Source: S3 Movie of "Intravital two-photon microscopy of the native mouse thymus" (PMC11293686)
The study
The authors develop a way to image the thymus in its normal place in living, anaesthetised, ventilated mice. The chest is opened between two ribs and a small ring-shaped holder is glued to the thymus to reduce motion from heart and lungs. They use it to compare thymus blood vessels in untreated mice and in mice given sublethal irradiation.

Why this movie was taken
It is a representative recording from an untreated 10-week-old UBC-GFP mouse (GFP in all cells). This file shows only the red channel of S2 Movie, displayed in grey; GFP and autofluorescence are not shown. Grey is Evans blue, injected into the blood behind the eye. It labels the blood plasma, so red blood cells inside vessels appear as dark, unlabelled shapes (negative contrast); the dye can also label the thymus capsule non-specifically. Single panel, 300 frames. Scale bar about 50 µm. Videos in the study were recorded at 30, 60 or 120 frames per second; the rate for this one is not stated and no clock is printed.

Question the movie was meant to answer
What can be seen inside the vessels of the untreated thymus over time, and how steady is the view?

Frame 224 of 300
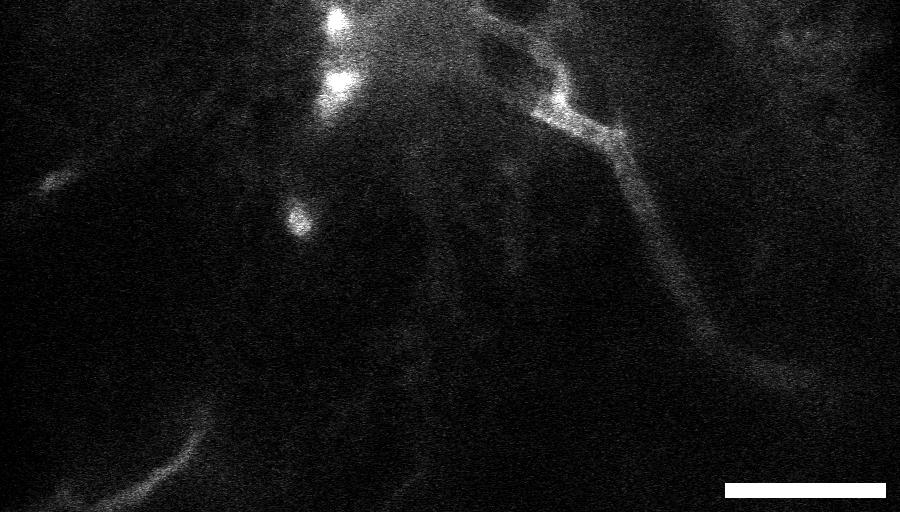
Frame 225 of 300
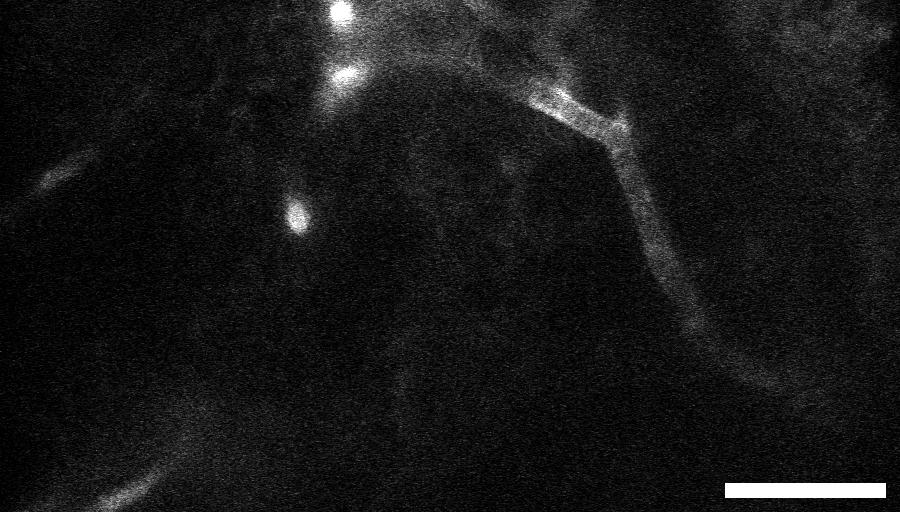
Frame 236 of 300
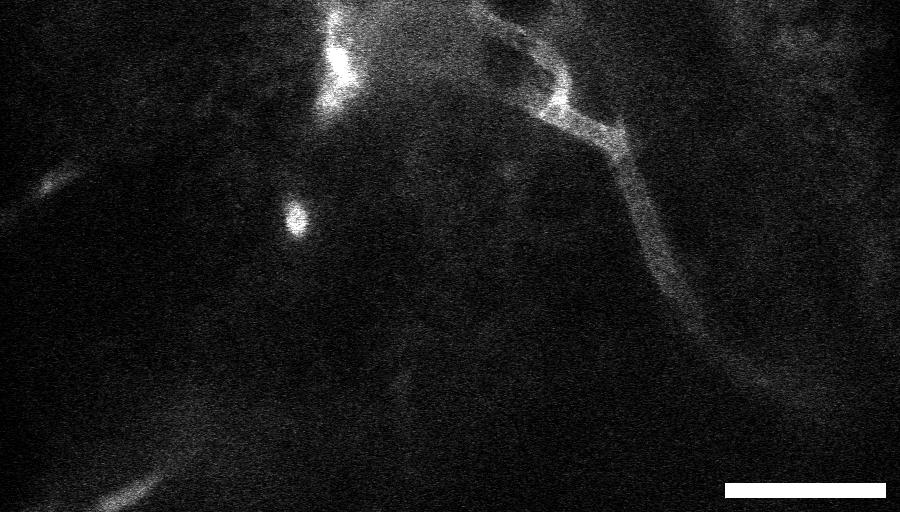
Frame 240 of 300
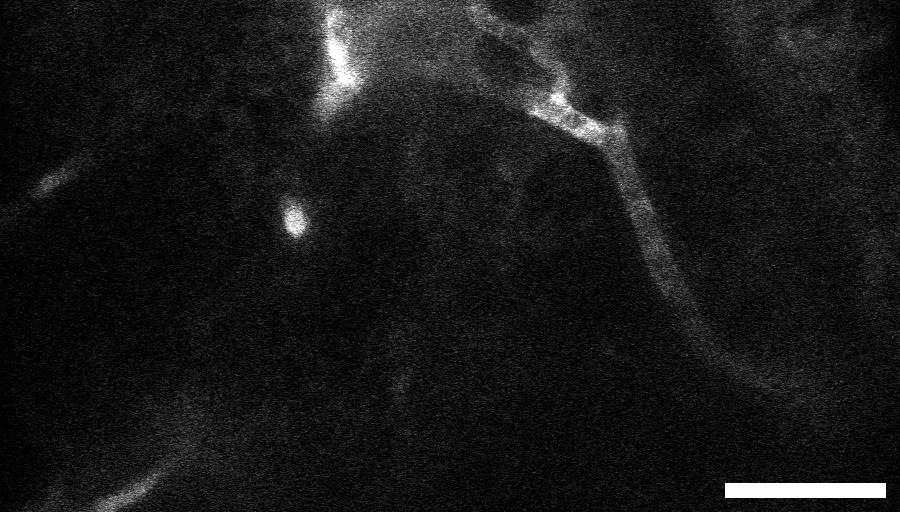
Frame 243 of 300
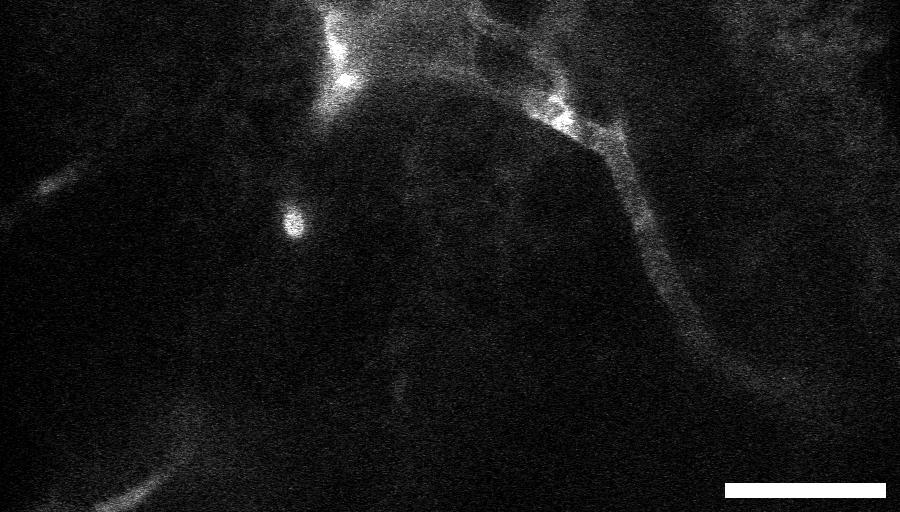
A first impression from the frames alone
A leukocyte-sized dark gap creeps along, and faster red-cell streaks follow it. The kymograph shows a dark band about 8-10 µm long moving at about 0.5 µm per frame, followed by a bright plasma tongue and then narrower dark streaks at roughly 1 µm per frame. The band is much slower than blood in the feeding capillary. A rolling or squeezing leukocyte with red cells behind it fits, and so does a red-cell aggregate in a slow venule. In the thymus the cell could be an entering progenitor, an exiting T cell or a passing neutrophil, but nothing here identifies it.

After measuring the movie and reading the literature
Slow white-cell-like body leads dark blood gap
In one event in one small blood vessel of a living mouse's thymus, a green body of about the size of a small white blood cell crept along much more slowly than the earlier blood, and a dark, plasma-poor column, probably packed red cells, followed close behind it.

Blood normally streams through the bright thymic vessel in this movie at about 5-8 pixels per frame. The first reader saw one dark gap creep through it, with faster streaks behind, and suggested a leukocyte with red cells following. No lineage or nuclear label exists, so cell type cannot be tested, and this is one event in one vessel of one mouse.

The gap is real. It is in the red-only movie and in the red channel of the three-colour version. It spans about 7.5-10.5 µm, moves 1.4-1.75 pixels, roughly half a micrometre, per frame, and is followed by streaks at about 0.8 µm per frame.

The matching three-colour movie allowed the test the first reader could not do. A compact green body moves on the gap's path at 1.3 pixels per frame and fades at the vessel top by about frame 255. The green excess along that path is 18 grey levels, above all 94 earlier placements of the path, whose mean is 0.9. Green hardly follows the dye in this vessel at other times, and a second dark gap carries no green.

The body is not simply the gap. In frames 212-232 it lies 12-21 pixels, about 4-6 µm, ahead of the darkest point. Against this, the lead shrinks to nothing by frames 244-252, the red signal is clipped at the vessel top, and the spatial registration of the two channels was not measured. A leukocyte with packed red cells behind it is the best reading, at about 70%; the gap being partly the cell itself is the main rival.

A weaker green signal sits at the upstream end during frames 100-195. That it is the same body is inferred; its short-window peaks do not exceed fluctuations elsewhere, and plugging of the vessel at that time is not shown. The apparent size falls to 3 µm late in the passage, and the blue channel rises slightly with the green. A nearby capillary also slowed, by about 20-25% during the event and more later, so the cell causing the slowing is untested.

The irradiated recording shows no comparable transit (0 of 1), a weak negative. The paper describes only red-cell flow here. Stacked red cells and leukocyte plugging are reported in other organs, so only the thymic setting is new. Repeat recordings with lineage labels would decide the cell's identity.

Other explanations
1. The dark gap is, or includes, the leukocyte itself (about 13%). For: 7.5-10.5 µm span; green and red minimum coincide at frames 244-252; saturation hides the cell's shadow earlier; a fixed green-to-red offset was not measured. Against: green is 12-21 px ahead in frames 212-232, and no channel time lag is seen. A fixed offset alone would not shrink to zero along the path unless the vessel turns.

2. Red-cell aggregate alone (about 7%). For: gap core nearly without green; second gap without green. Against: the green body on the same path, above 94 of 94 controls.

3. Field-wide slowing of an ordinary red-cell train (about 6%). For: the capillary slowed too, by about 20-25% in frames 200-250. Against: this vessel slowed about 3-4-fold, with the green body present.

4. Motion, focus or colour artefact (about 4%). For: clipped red, drifting green baseline, weak blue rise. Against: image shifts over 4 px only in frames 19 and 225; green-on-red slope outside the event 0.03, r 0.08; no green in the second gap.

Also open within the main reading: a GFP-bright immature red cell or a platelet or cell cluster in place of a leukocyte; UBC-GFP red-cell brightness was not tested.

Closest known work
Nearest opened: PMC10237479 (passages). Same: dye-excluding stacked red cells moving together, and nucleated leukocytes in vessels, by intravital microscopy. Differs: rat, after renal ischaemia, other organs; the passages read do not describe a leukocyte leading a red-cell column.

PMC8395146 (opened, passages): leukocytes plug mouse brain capillaries after haemorrhage, infrequently. Same: leukocyte impeding a small vessel in vivo. Differs: disease, plugging rather than slow passage.

PMC10495839 (opened, passages): brain capillary stalls, neutrophils suggested for the longer ones. Differs: cells not labelled.

PMC6516827 (opened, passages): single-cell flow in retina, citing capillary leukocyte velocity work. Differs: organ; no such event in the passages read.

PMC11293686 (source): same recording, event not described.

Left as new: only the setting, one such passage in the native thymus. Red-cell trains behind slower white cells are textbook microcirculation from memory; I did not open a primary paper on that exact pattern.

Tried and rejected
Drift/focus: image shifts over 4 px only in frames 19 and 225, not across the event.
Colour cross-talk: disfavoured by the vessel regression outside the event and the green-free second gap.
Gap equals cell: disfavoured, not excluded; the lead vanishes at frames 244-252.
Plugging during the dwell: dropped; streak speed there is unreliable.
Green scan: top S2 hit Z 8.2, dwell hits Z 2.7-4.3, S4 hits Z up to 3.1, so the weakest dwell hits overlap the S4 level.
S5 slow-dip scan: dips to -52%, not followed.
Frame rate: image-motion periods of 11.5 and about 7.3 frames would suit ventilation and heart at 30 fps; a guess, so speeds stay per frame.
Not run: spatial registration of green to red on static structures.
First script failed on an import.

